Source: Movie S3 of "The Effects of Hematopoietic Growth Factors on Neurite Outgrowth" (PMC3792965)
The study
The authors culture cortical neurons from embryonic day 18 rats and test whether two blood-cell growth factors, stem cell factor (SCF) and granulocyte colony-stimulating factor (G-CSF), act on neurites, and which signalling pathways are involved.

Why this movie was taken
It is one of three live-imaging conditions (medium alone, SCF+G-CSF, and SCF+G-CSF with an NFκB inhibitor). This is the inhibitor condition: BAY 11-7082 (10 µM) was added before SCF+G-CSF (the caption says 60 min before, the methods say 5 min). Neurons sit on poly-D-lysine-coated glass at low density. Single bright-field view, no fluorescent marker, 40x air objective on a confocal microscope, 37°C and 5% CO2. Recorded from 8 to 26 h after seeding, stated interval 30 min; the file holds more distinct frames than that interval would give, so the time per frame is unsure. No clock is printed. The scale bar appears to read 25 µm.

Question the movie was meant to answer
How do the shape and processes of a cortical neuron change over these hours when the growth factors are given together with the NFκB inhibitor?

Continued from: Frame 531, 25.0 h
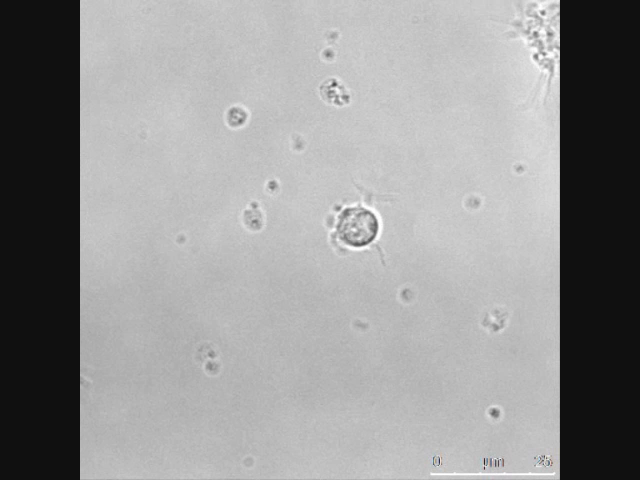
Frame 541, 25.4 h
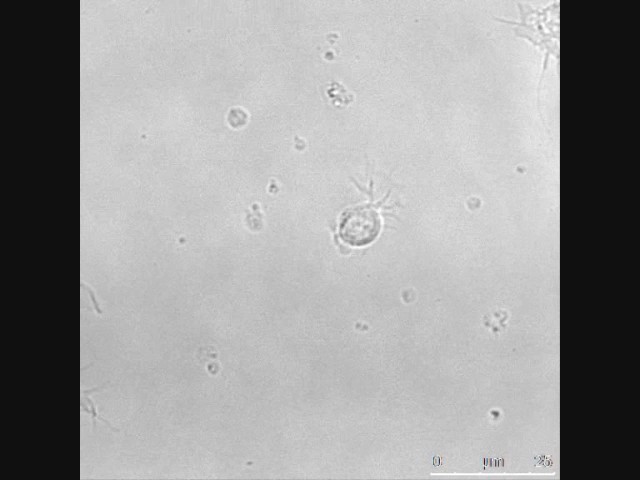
The neuron shows a wide array of processes spanning its upper pole and adjoining flank, but still has no clear neurite and remains in stage 1. The short stalk now carries a forked tip with a faint extension reaching about 9–10 µm, while a branched process and several short spikes fan out beside it. The strand at the soma's base has gone. Renewed actin assembly at the favoured shoulder probably contributes, but the focus has moved nearer the glass, sharpening thin processes while the soma's rim fades to about half its contrast, so part of the apparent broadening may be filaments that were there before and only now resolved. The forked stalk resembles a small growth cone, though microtubule entry is unproven.

The neighbour's periphery looks flatter, spikier and less granular, which the same focus change could explain. Its trailing strands now appear as one dark base with a thin, curved tail about 15 µm long or more, perhaps a retraction fibre or an extending process. At the opposite edge of the field, a smooth strand and a branched, growth-cone-like tip have entered from out of view. Process extension thus continues late under BAY 11-7082, while lasting retention in the main neuron remains undemonstrated.

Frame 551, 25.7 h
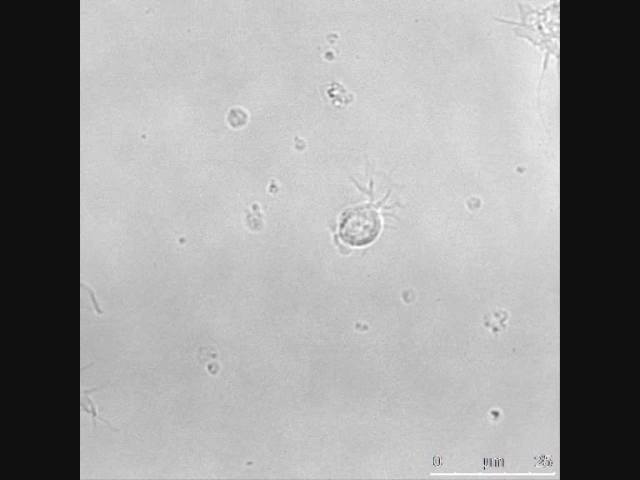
The neuron's behaviour over this interval was not recorded, since both ends of it show the same snapshot: stage 1, with its forked stalk, the branched process beside it and the short spikes unmoved. The granules in its soma, the neighbour's spiky periphery and thin tail, and the growth-cone-like tip at the opposite edge of the field are identical too. As in the earlier pauses, this comes from half-hourly imaging with repeated frames, so it is not evidence that adhesions or microtubules have secured the stalk.

With recording due to end at about 26 h, the fate of this array may go unseen. Every earlier fan at this shoulder was withdrawn or remodelled, so another collapse is plausible, but a late move to stage 2 cannot be excluded. The interval adds nothing about BAY 11-7082's effect.

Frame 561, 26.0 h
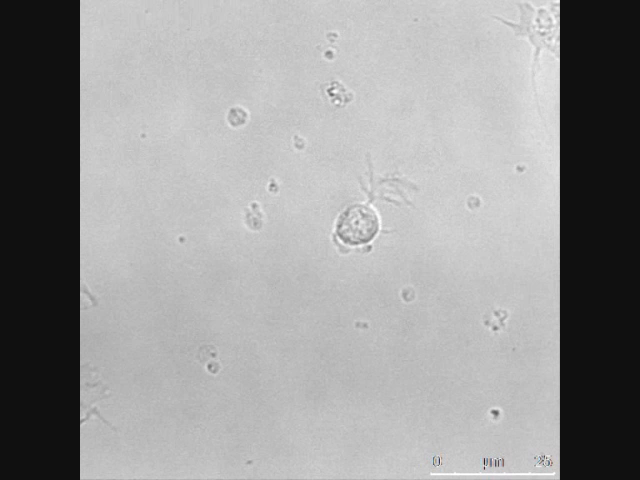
The neuron ends the recording still trying to build a process: its array did not collapse but regrouped into a fan about as large as the one at 22.0 h. The forked stalk is now a slender strand reaching about 10 µm, and the short flank spikes have given way to several curved, branched filaments reaching about 9–10 µm, with little left on that flank but one small spike. These are probably actin bundles converging on the favoured shoulder, perhaps linked by thin lamella. The array thus occupied the shoulder in two successive snapshots but changed its form between them, so stabilisation is unproven and stage 1 remains the safest reading. The soma is rounder, its granules have rearranged, and a dark bead has joined the basal lobes.

The neighbour's soma has moved into view, flanked by a tapered process and a tail of about 17 µm that is present in both of the last two snapshots, favouring a sustained process, though a retraction fibre remains possible. At the opposite edge, the smooth strand has shortened into a small fork. Through 26 h, initiation persists under BAY 11-7082, while the main neuron shows no lasting neurite; assigning that to NFκB needs the paired movies.

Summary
A freshly plated cortical neuron normally rebuilds its neurites by spreading actin-rich filopodia and lamellipodia; in other cultures, microtubules then advance into these and consolidate a shaft [PMC10913830]. The main neuron here showed repeated initiation without lasting retention. At 8.0 h it was round with a low fringe. At 10.9 h it had a fan of about 7–8 µm on its upper shoulder, toward which the soma bulged until 11.4 h; the fan was lost by 11.9 h. It then probed several sites and was nearly bare at 16.0 h. Stronger attempts followed at the same shoulder: a stalk with a growth-cone-like tip of about 9 µm at 18.1 h, and fans of about 10 µm at 20.1 h, 8 µm at 22.0 h and 10 µm at 26.0 h. Each earlier one collapsed or was remodelled by the next snapshot or two; the last one's fate is unseen. Actin was probably assembled and pulled back before microtubules or adhesions could secure a shaft. The neighbour, already branched at 8.0 h, remodelled throughout, filled with granules from about 17 h, and ended with a tapered process and a tail of about 17 µm.

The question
The movie answers the descriptive question partly. With SCF, G-CSF and BAY 11-7082 present, the main neuron keeps a round soma of nearly constant size and repeatedly extends thin processes, but shows no clear lasting neurite: compare 8.0, 13.8, 17.2, 22.0 and 26.0 h. The file holds 38 distinct snapshots, about half an hour apart, each repeated, so collapse can be seen but not timed more finely. In the paired movies, the SCF+G-CSF neuron also stays round and nearly bare until about 16.5 h, then has a process of about 15 µm by 17 h and ends with branched neurites of about 15 µm or more on opposite sides; the medium-only neuron remodels short processes and keeps a tapered lamella. The main neuron therefore differs from the SCF+G-CSF neuron mainly in the second half, in what it retains. With one main cell per condition this does not show that NFκB is responsible. The neighbour under the same treatment grows longer processes, about a third of untreated cortical neurons in another study were still in stage 1 at 24 h [PMC11391768], and BAY 11-7082 disables ubiquitin-conjugating enzymes rather than inhibiting IκB kinase directly [PMC3685219].

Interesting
First, protrusion keeps returning to one shoulder: about a third of the edge holds most of the protrusion in 32 of 38 snapshots, leaving out the flank with the lasting low lobe opposite. This could mean a lasting polarity axis, perhaps set by the centrosome or by adhesion. The shoulder also faces almost directly toward the neighbour, so an external cue is possible. I am fairly sure of the recurrence, but unsure of the cause. Centrosome and actin reporters, and isolated cells, would test it.

Second, protrusion grew but still failed to last: the area covered roughly doubled after about 16.5 h, while the longest reach rose only from about 8 µm at 10.9 h to 9–10 µm from 18.1 h. The final two snapshots were focused closer to the glass, so their extra filaments should not be counted as growth. Initiation and stabilisation may be separable, with stabilisation limiting. I am moderately sure. Live tubulin imaging, or low-dose taxol or blebbistatin, could show which step fails.

Third, cells in the same medium differ greatly: the neighbour was branched when the main neuron was bare. They may differ in type, age or drug response. The difference is clear, its cause unknown. Imaging many cells, then staining for cell identity and p65 location, would test it.

